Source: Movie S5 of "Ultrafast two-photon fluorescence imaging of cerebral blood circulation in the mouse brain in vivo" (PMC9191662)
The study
The authors add an ultrafast line-scanning module (FACED) to a two-photon microscope and film blood flow through a cranial window over the visual cortex of wild-type C57BL/6J mice, head-fixed and awake unless stated otherwise, in vessels of different sizes and depths.

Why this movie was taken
It is one of the full-frame recordings of capillaries, here at 600 µm below the dura. The blood plasma is labelled with an injected dextran-conjugated dye (FITC or Rhodamine B; which one is not stated for this movie) and appears bright; red blood cells are unlabelled and appear as dark objects against it. Single grayscale panel, field of view 50 µm × 100 µm. Imaging was at a 1 kHz frame rate; the printed clock runs from 0.000 to 4.992 s over 1250 movie frames, many of them repeats, so displayed images may be binned or subsampled. Parts of a capillary slightly out of the focal plane look dimmer. Red arrowheads, where present, were added by the authors to mark moments of interest.

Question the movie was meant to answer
How do red blood cells move along this deep capillary over time?

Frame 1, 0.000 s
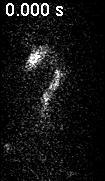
This capillary belongs to the exchange network deep in the mouse visual cortex, 600 µm below the dura, where red blood cells deliver oxygen to neurons and glia. Mouse red cells are about 6 µm across, wider than many brain capillaries, so they usually deform and travel in single file, separated by stretches of plasma. The dextran dye normally stays in plasma because the endothelial blood-brain barrier retains it, and red cells exclude it, so each passing cell should interrupt the fluorescence. Flow depends on the pressure drop across the network and on resistance set by vessel calibre, contractile mural cells upstream, and the blood cells themselves. The recording therefore asks how fast, how regularly and in which direction red cells pass.

At this first moment, plasma fills a short, broad, bright segment and a narrower, curving limb a few micrometres wide, probably parts of one hooked capillary. The dark stretch at the bend between them could hold red cells, or the vessel could leave the focal plane there; the limb's fading far end is more likely a change in depth. Small breaks along the limb are too close to the photon noise to call cells. One frame cannot show flow or its direction; a gap that moves or refills would identify red cells.

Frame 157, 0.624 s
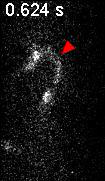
Red cells are travelling in single file up the limb, round the bend and into the broad segment, while plasma refills the vessel behind each one. One gap, probably one cell, can be followed in four successive images: it lies in mid-limb at 0.144 s, nearer the bend at 0.156 s, entering the curve at 0.168 s and on the arch at 0.180 s. It covers about 20 µm in 36 ms, roughly 0.6 mm/s. Others take the same course, as at 0.072-0.096 s, and the pattern as a whole shifts this way at about 0.6 mm/s. In other work, cells in awake mouse cortical capillaries average about 0.7 mm/s (PMC6636997), so this is ordinary flow.

The bend carries plasma as well as cells, so the two segments are one hooked capillary, although it stays dimmer than either and probably lies partly out of focus. A gap of about one deformed cell now divides mid-limb. The authors' arrowhead appears here; their legend uses it for the onset of reversed flow, but one image cannot show that change.

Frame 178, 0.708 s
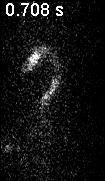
Red cells first continue up the limb to the bend, then probably step back briefly before the usual flow resumes. The mid-limb gap of 0.624 s lies just past the bend at 0.636 s and about 4 µm closer to the arch at 0.648 s, so the cell that made it slows as it reaches the curve. In the next two images a gap lies progressively farther down the limb, about 6 µm by 0.660 s and another 6 µm by 0.672 s, as expected if the same cell is pushed backward at roughly 0.5 mm/s. By 0.684 s a gap is back near the bend, and at 0.696 s it is on the arch, so forward flow has returned.

The authors' arrowhead covers this interval and disappears at 0.708 s, which fits a short reversal of flow. The back-step spans only two image intervals, however, and a fresh cell coming up the limb could imitate it, so these images alone leave it uncertain. A drop or reversal of the small pressure difference along the capillary would explain it better than a plug, because gaps keep moving in both directions.

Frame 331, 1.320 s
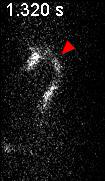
Red cells run from the limb round the bend into the broad segment for most of this interval, then slow and start moving backward near its end. Between about 1.05 and 1.25 s the train of gaps shifts toward the broad segment at roughly 0.7-0.8 mm/s. The gaps at 0.804 and 0.912 s and the fuller plasma columns at 1.020 and 1.116 s are parts of that moving train. Uneven spacing is typical of capillaries in other studies, because upstream branches divide cells and plasma unequally.

At 1.296 s a gap sits just past the bend; it lies about 5 µm farther down the limb at 1.308 s and slightly farther now. If it is one cell, it is retreating at roughly 0.1-0.4 mm/s, against the flow seen until then. The authors' arrowhead, their sign for reversed flow, appears now, just after this change. At 1.212 s plasma traces the whole arch, so the bend is open and a local plug need not be involved. A brief change in the pressures at the two ends of the capillary is the likelier cause, though nothing here measures pressure.

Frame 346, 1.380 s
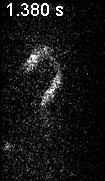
Flow in the capillary has reversed, and red cells are being carried from the bend back down the limb. The gap now in the limb lies about 3 µm farther from the bend at 1.332 s than at 1.320 s and, fainter, about 5 µm farther again at 1.344 s, roughly 0.25-0.45 mm/s. Another dark interval on the arch at 1.368 s has moved about 4 µm toward the limb by 1.380 s. Plasma and cells shift together, which is what a reversed pressure difference would do to a single-file column.

The bend looks dark for much of this time, but a lingering cell is not needed to explain it: the arch is weakly in focus, and cells are being drawn back over it. The authors' arrowhead, which marks reversed flow, stays on throughout and disappears now. These shallow gaps are near the photon noise, so the later steps are less certain than the first.

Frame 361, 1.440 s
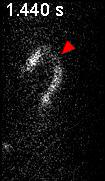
The backward flow dies out and red cells probably resume their usual course toward the broad segment. A gap in mid-limb at 1.392 s lies about 4 µm farther from the bend at 1.404 s, the tail of the reversal, at roughly 0.3 mm/s. In the following image, 1.416 s, a gap lies about 6 µm nearer the bend instead. The mid-limb gap at 1.428 s likewise gives way to one about 9 µm closer to the arch now. If these pairs are single cells, forward speed has recovered to roughly 0.5-0.7 mm/s within two or three images of the turn.

The column therefore swings from backward to forward in about 12-25 ms. Such a change is plausible because viscous drag dominates over inertia in so small a vessel, so flow follows pressure almost at once. The authors' arrowhead is absent during the recovery and returns at this frame, which their legend makes another onset of reversed flow. Cells are close together here, so swapped identities remain possible.

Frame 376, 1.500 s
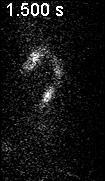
Red cells are driven backward again, from just past the bend down the limb, for about 50 ms. A gap close to the bend hardly moves between 1.440 and 1.452 s, lies about 7 µm farther down the limb at 1.464 s, farther still as a fainter gap at 1.476 s, and near the lower limb at 1.488 s. If this is one cell, it retreats about 20 µm at roughly 0.3-0.7 mm/s after its brief halt. Plasma refills the upper limb behind it, again as if the whole column moves and not just one cell.

By 1.500 s a gap lies about 8 µm nearer the bend than at 1.488 s, consistent with forward flow resuming, and the authors' arrowhead disappears at the same moment. This second reversal resembles the one that ended at about 1.4 s, roughly a tenth of a second earlier. Because one dark interval at 1.476 s appears double, neighbouring cells could have been exchanged.

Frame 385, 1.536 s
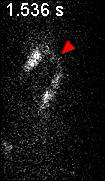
Red cells move in the usual direction again, up the limb, over the bend and toward the broad segment. The mid-limb gap of 1.500 s lies near the curve at 1.512 s and on the arch at 1.524 s, about 20 µm in 24 ms, or roughly 0.8 mm/s. A second gap follows behind it: low in the limb at 1.512 s, in mid-limb at 1.524 s and close to the bend now, at about 0.6-0.75 mm/s. Two cells keeping their spacing as they advance is good evidence that the column moves together.

They are about 18 µm apart, so some 40 cells pass per second, close to the average of about 42 per second measured in awake mouse cortex (PMC6636997). The second cell's last step is shorter than its first, so flow may be slowing. The authors' arrowhead returns at this frame, which they use for reversed flow, and the bend is dim because a cell is arriving there.

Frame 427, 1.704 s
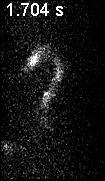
Flow reverses, stands still and then restarts, the longest disturbance so far. The cell near the bend at 1.536 s is pushed down the limb, its gap about 4 µm farther at 1.548 s and 8 µm farther at 1.560 s, roughly 0.3-0.4 mm/s backward. A later gap repeats the course: on the arch at 1.596 s, just past the bend at 1.608 s and about 12 µm from its start by 1.620 s. It then stays within about 2-3 µm through six images, until 1.680 s, with plasma on both sides. A single cell is therefore probably held almost motionless for about 60 ms. Different cells landing on one spot in every image is far less likely.

By 1.692 s a gap lies about 6 µm nearer the bend, and at 1.704 s it is on the arch, so forward flow has returned at roughly 0.5-0.9 mm/s. The authors' arrowhead spans the whole episode. The cell stops in the limb, not in the sharp bend, and comes away in the direction it came from before the reversal. This suggests a brief balance of pressures across the capillary and not a cell stuck at the curve.

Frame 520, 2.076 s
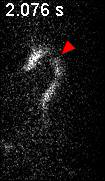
Red cells flow steadily up the limb, round the bend and into the broad segment, with no reversal or lasting blockage that I can detect. The pattern of gaps shifts in this direction at about 0.8 mm/s through the interval, somewhat faster than before the reversals. Near its end one gap can be followed from low in the limb at 2.040 s to just past the bend at 2.052 s and onto the arch at 2.064 s, at roughly 0.7-0.75 mm/s, with another advancing behind it until now.

The mid-limb gap at 1.764 s and the dark stretches past the curve at 1.824 and 1.956 s are views of this passing train. The bend is also dark at 1.884 and 2.016 s without an arrowhead, so the authors' mark does not stand for dimness. It returns now, and by their legend signals another onset of reversed flow, which this single image cannot show. The broad segment dims but never breaks, perhaps because its lumen is wide enough for plasma to surround each cell.

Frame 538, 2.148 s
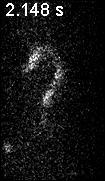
Red cells advance toward the bend at first, but their course during the authors' marked interval is ambiguous. One gap moves up the limb from 2.064 through 2.076 to 2.088 s, about 12 µm at roughly 0.5 mm/s. After that, a gap lies progressively farther down the limb at 2.100 and 2.112 s, and a second, starting on the arch at 2.124 s, lies farther down at 2.136 s and faintly in mid-limb now. Read this way, cells are pushed back at roughly 0.5-0.9 mm/s, in line with the authors' arrowhead for reversed flow.

The same images can also be read as cells still moving forward. With gaps spaced this closely, a shift of about 9-10 µm per image fits almost equally well in either direction. The arrowhead disappears now. Whichever reading is right, the gaps keep changing place, so no cell is held at the curve for long. The bend's darkness at 2.112-2.124 s therefore does not need a hesitating cell.

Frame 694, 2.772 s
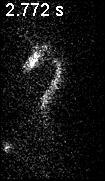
Red cells stream up the limb and round the bend into the broad segment for about 0.6 s, with no sustained reversal or blockage and none of the authors' marks. The train of gaps shifts in this direction at about 0.7 mm/s on average, so the disturbance near 2.1 s has left no lasting change.

The train is irregular. The limb just past the curve carries little plasma at 2.256 s but has refilled by 2.352 s; a gap of about one deformed cell divides mid-limb at 2.568 s, and now the limb holds a nearly continuous column with a dark interval near the bend. At 2.664 s the limb is dim and broken along much of its length while the broad segment stays bright, so this is not a general loss of signal. Closely packed cells leaving little plasma between them would explain it, though photon noise contributes. Such clustering followed by a plasma-rich stretch fits the uneven spacing seen earlier.

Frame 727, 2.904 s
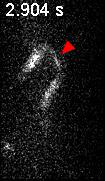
Red cells keep coming up the limb one after another and pass over the bend toward the broad segment. A gap in the upper limb at 2.796 s lies about 5 µm nearer the curve at 2.808 s and on the arch at 2.820 s. The next follows the same course, from mid-limb at 2.832 s to just past the bend at 2.844 s and the arch at 2.856 s. A third moves from mid-limb at 2.856 s toward the bend at 2.868 s. Each covers about 0.4-0.75 mm/s, and the pattern as a whole moves at about 0.6 mm/s. Three cells taking the same path at similar speed make a chance match unlikely.

Plasma fills the limb at 2.880 s, and another gap then climbs from mid-limb at 2.892 s to the upper limb now, at about 0.7 mm/s. The authors' arrowhead, their sign for reversed flow, appears as this cell approaches the bend. Its motion up to now is still forward, so the image shows at most the moment before a turn.

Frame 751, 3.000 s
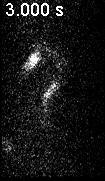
Flow reverses here more clearly than anywhere before, and individual red cells can be seen to turn round. The cell nearing the bend at 2.904 s slows to a halt over 2.916-2.928 s, then is carried back down the limb, its gap about 6 µm farther at 2.940 s, 12 µm at 2.952 s and 16 µm at 2.964 s. This is roughly 0.5 mm/s backward at first, then 0.3 mm/s. Behind it a second cell is drawn back round the bend: its gap lies on the arch at 2.952-2.964 s, just past the curve at 2.976 s and in the upper limb at 2.988 s.

This second cell loses speed with each step, from about 0.5 to 0.1 mm/s, and has almost stopped now. Two cells decelerating together show the whole column being pushed back and coming to rest, not one cell slowing to refold. The authors' arrowhead covers the episode and disappears now. A passing reversal of the pressure difference is the simplest cause, but its origin, such as a change in a neighbouring branch, lies outside the view.

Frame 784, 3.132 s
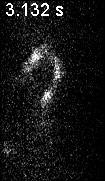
Forward flow restarts, and red cells again travel up the limb and over the bend into the broad segment. The cell that had stopped in the upper limb moves only about 1-2 µm toward the bend by 3.012 s, then about 9 µm to reach the arch at 3.024 s, so the column goes from rest to roughly 0.75 mm/s within about 25 ms. Two more cells follow: one from mid-limb at 3.036 s to the bend at 3.048 s and the arch at 3.060 s, the other from mid-limb at 3.060 s to the bend at 3.072 s and the arch at 3.084 s, both at roughly 0.5-0.75 mm/s.

A plasma-rich stretch comes next, with no deep gap in the limb between 3.084 and 3.120 s, and a shallow one in mid-limb now. The cells leave the way they would have gone before the turn, and no packed queue passes. The vessel was therefore probably not plugged, and the pause belonged to the flow as a whole.

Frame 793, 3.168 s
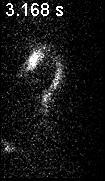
One red cell can now be followed through the bend. Its gap lies in mid-limb at 3.132 s, about 5 µm nearer the curve at 3.144 s, just past the bend at 3.156 s and on the arch now. It covers roughly 20 µm in 36 ms, or about 0.6 mm/s, from the limb toward the broad segment, while plasma refills the limb behind it.

The limb's plasma reaches closer to the curve with each image because it follows this departing cell; it needs no second cell or backflow to explain it. The cell's steps lengthen slightly, from about 5 to 8 µm, as it rounds the curve, so this passage gives no sign that refolding at the bend delays it. The next shallow gap has already entered the lower limb. Steady single-file flow has thus returned.

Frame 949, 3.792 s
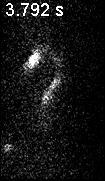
Red cells pass up the limb and round the bend into the broad segment for another 0.6 s, more slowly than before but without a detectable reversal and with none of the authors' marks. Individual cells can be followed over most of the hook. One gap enters mid-limb at 3.180 s and reaches the arch by about 3.22 s. Another takes from 3.432 to 3.492 s to cover the same stretch, some 23 µm at about 0.4 mm/s. The train averages roughly 0.45 mm/s, about two-thirds of its speed at 2.2-2.7 s, so flow varies over seconds as well as in brief reversals.

Gaps just past the curve, as at 3.372, 3.684 and 3.792 s, are cells about to enter the bend. Some take steps of only 1-4 µm between images there, as at 3.264-3.276 s, so slight slowing is possible, but others do not. The broad segment dims at 3.276 s and recovers, probably as cells displace its plasma. A small, separate plasma spot deeper in the field also varies; whether it belongs to this capillary is unclear.

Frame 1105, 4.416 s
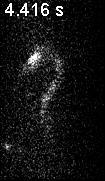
Red cells keep moving in single file from the limb round the bend into the broad segment, at about 0.5 mm/s, with no detectable reversal and none of the authors' marks. A gap in mid-limb at 4.260 s reaches the upper limb at 4.272 s, the bend at 4.284 s, the arch at 4.296 s and the broad segment's edge at 4.308 s, about 25 µm in 48 ms. Its steps stay near 6-7 µm, so this cell rounds the curve without measurable delay. The single gaps in the upper limb at 3.996 and 4.308 s are other members of the same train.

Plasma faintly traces the arch at 4.212, 4.308 and 4.416 s, as expected of an open bend between passing cells. The limb and broad segment are both dimmer around 4.1-4.2 s and then partly recover. More cells per length of vessel would explain it, but a slight depth shift of the awake brain could also dim them, so a cell-rich phase remains a guess.

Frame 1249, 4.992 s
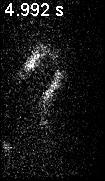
Red cells continue to the end of the recording in steady single file, up the limb, round the bend and into the broad segment at about 0.5 mm/s. One gap passes from low in the limb at 4.524 s to the arch at 4.572 s, about 25 µm in 48 ms. The mid-limb gap at 4.896 s lies nearer the bend at 4.908 s, just past it at 4.920 s and on the arch at 4.932 s. The dark interval just past the curve now belongs to another cell on the same course. Spacing is still irregular, with plasma filling the limb at 4.512 s and joining it to the arch by 4.800 s.

Since about 3.02 s I find no further reversal, and the authors mark none. The capillary's ordinary state is therefore forward flow at roughly 0.4-0.9 mm/s, interrupted in the first three seconds by brief back-flow, with one standstill of about 60 ms. Cells passed the bend freely afterward, so these events left no lasting obstruction.

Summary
This hooked capillary carries red blood cells in single file through deep visual cortex. Red cells exclude the dextran dye, so each passing cell makes a moving gap in the plasma. For most of the recording cells travel up the narrow limb, round the bend and into the broad segment, at roughly 0.4-0.9 mm/s. In other work, cells in awake mouse cortical capillaries average about 0.7 mm/s (PMC6636997).

This flow is interrupted by short reversals. The authors mark six episodes, starting at 0.624, 1.320, 1.440, 1.536, 2.076 and 2.904 s and lasting about 60-170 ms; their legend gives the arrowheads as onsets of reversed flow. Backward movement is clearest at 2.928-3.000 s, where two cells are carried back down the limb and slow together. It is also visible at about 1.30-1.40 and 1.44-1.49 s. Between 1.536 and 1.620 s cells move back, and one then stands almost still in the limb until 1.680 s. At 0.624 s a back-step is probable, and at 2.076 s the images fit either direction. Each time forward flow returns within tens of milliseconds, and after about 3.02 s it continues to the end without another detectable reversal.

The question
Red cells move in an irregular single file from the limb to the broad segment, but the direction is not fixed. Individual cells can be followed through the bend at 0.144-0.180, 3.132-3.168, 3.432-3.492, 4.260-4.308 and 4.524-4.572 s. During reversals cells move back by about 10-20 µm at roughly 0.1-0.7 mm/s, halt and set off forward again. Forward speed is about 0.6 mm/s at the start, roughly 0.7-0.9 mm/s in much of the middle and about 0.5 mm/s after 3.1 s. The faster speeds are less certain, because at 12 ms between images a cell then moves nearly as far as the spacing between neighbours.

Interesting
1. The whole column seems to reverse, and not just one cell. At 2.952-2.964 s two gaps retreat together, and the cell that stood still at 1.620-1.680 s did so in the limb, away from the bend. This favours a brief balance or reversal of the pressure difference across the capillary over a cell stuck at the curve. I am fairly confident of the motion but guessing at the cause. In model networks a vessel linking two branches can carry flow either way, depending on resistance and red cell content (PMC9270315). Filming the vessels at both ends at the same time would test this.

2. Three of the marked onsets, at 1.320, 1.440 and 1.536 s, follow each other after about 0.10-0.12 s, close to the heartbeat interval expected in an awake mouse. The pulse could tip a nearly balanced capillary into reverse, but three events are too few to show it. Recording the heartbeat and body movement with the flow would decide.

3. A reversal carries the same red cells past the same tissue again, so local oxygen delivery may dip for a tenth of a second. Oxygen does vary between single red cells in capillaries (PMC4775210), but nothing here measures it. An oxygen-sensitive phosphorescent probe in this vessel during a reversal would show whether neurons could notice. The broad segment dims but never breaks, perhaps because plasma surrounds each cell in a wider lumen; a three-dimensional image of the wall would test that.

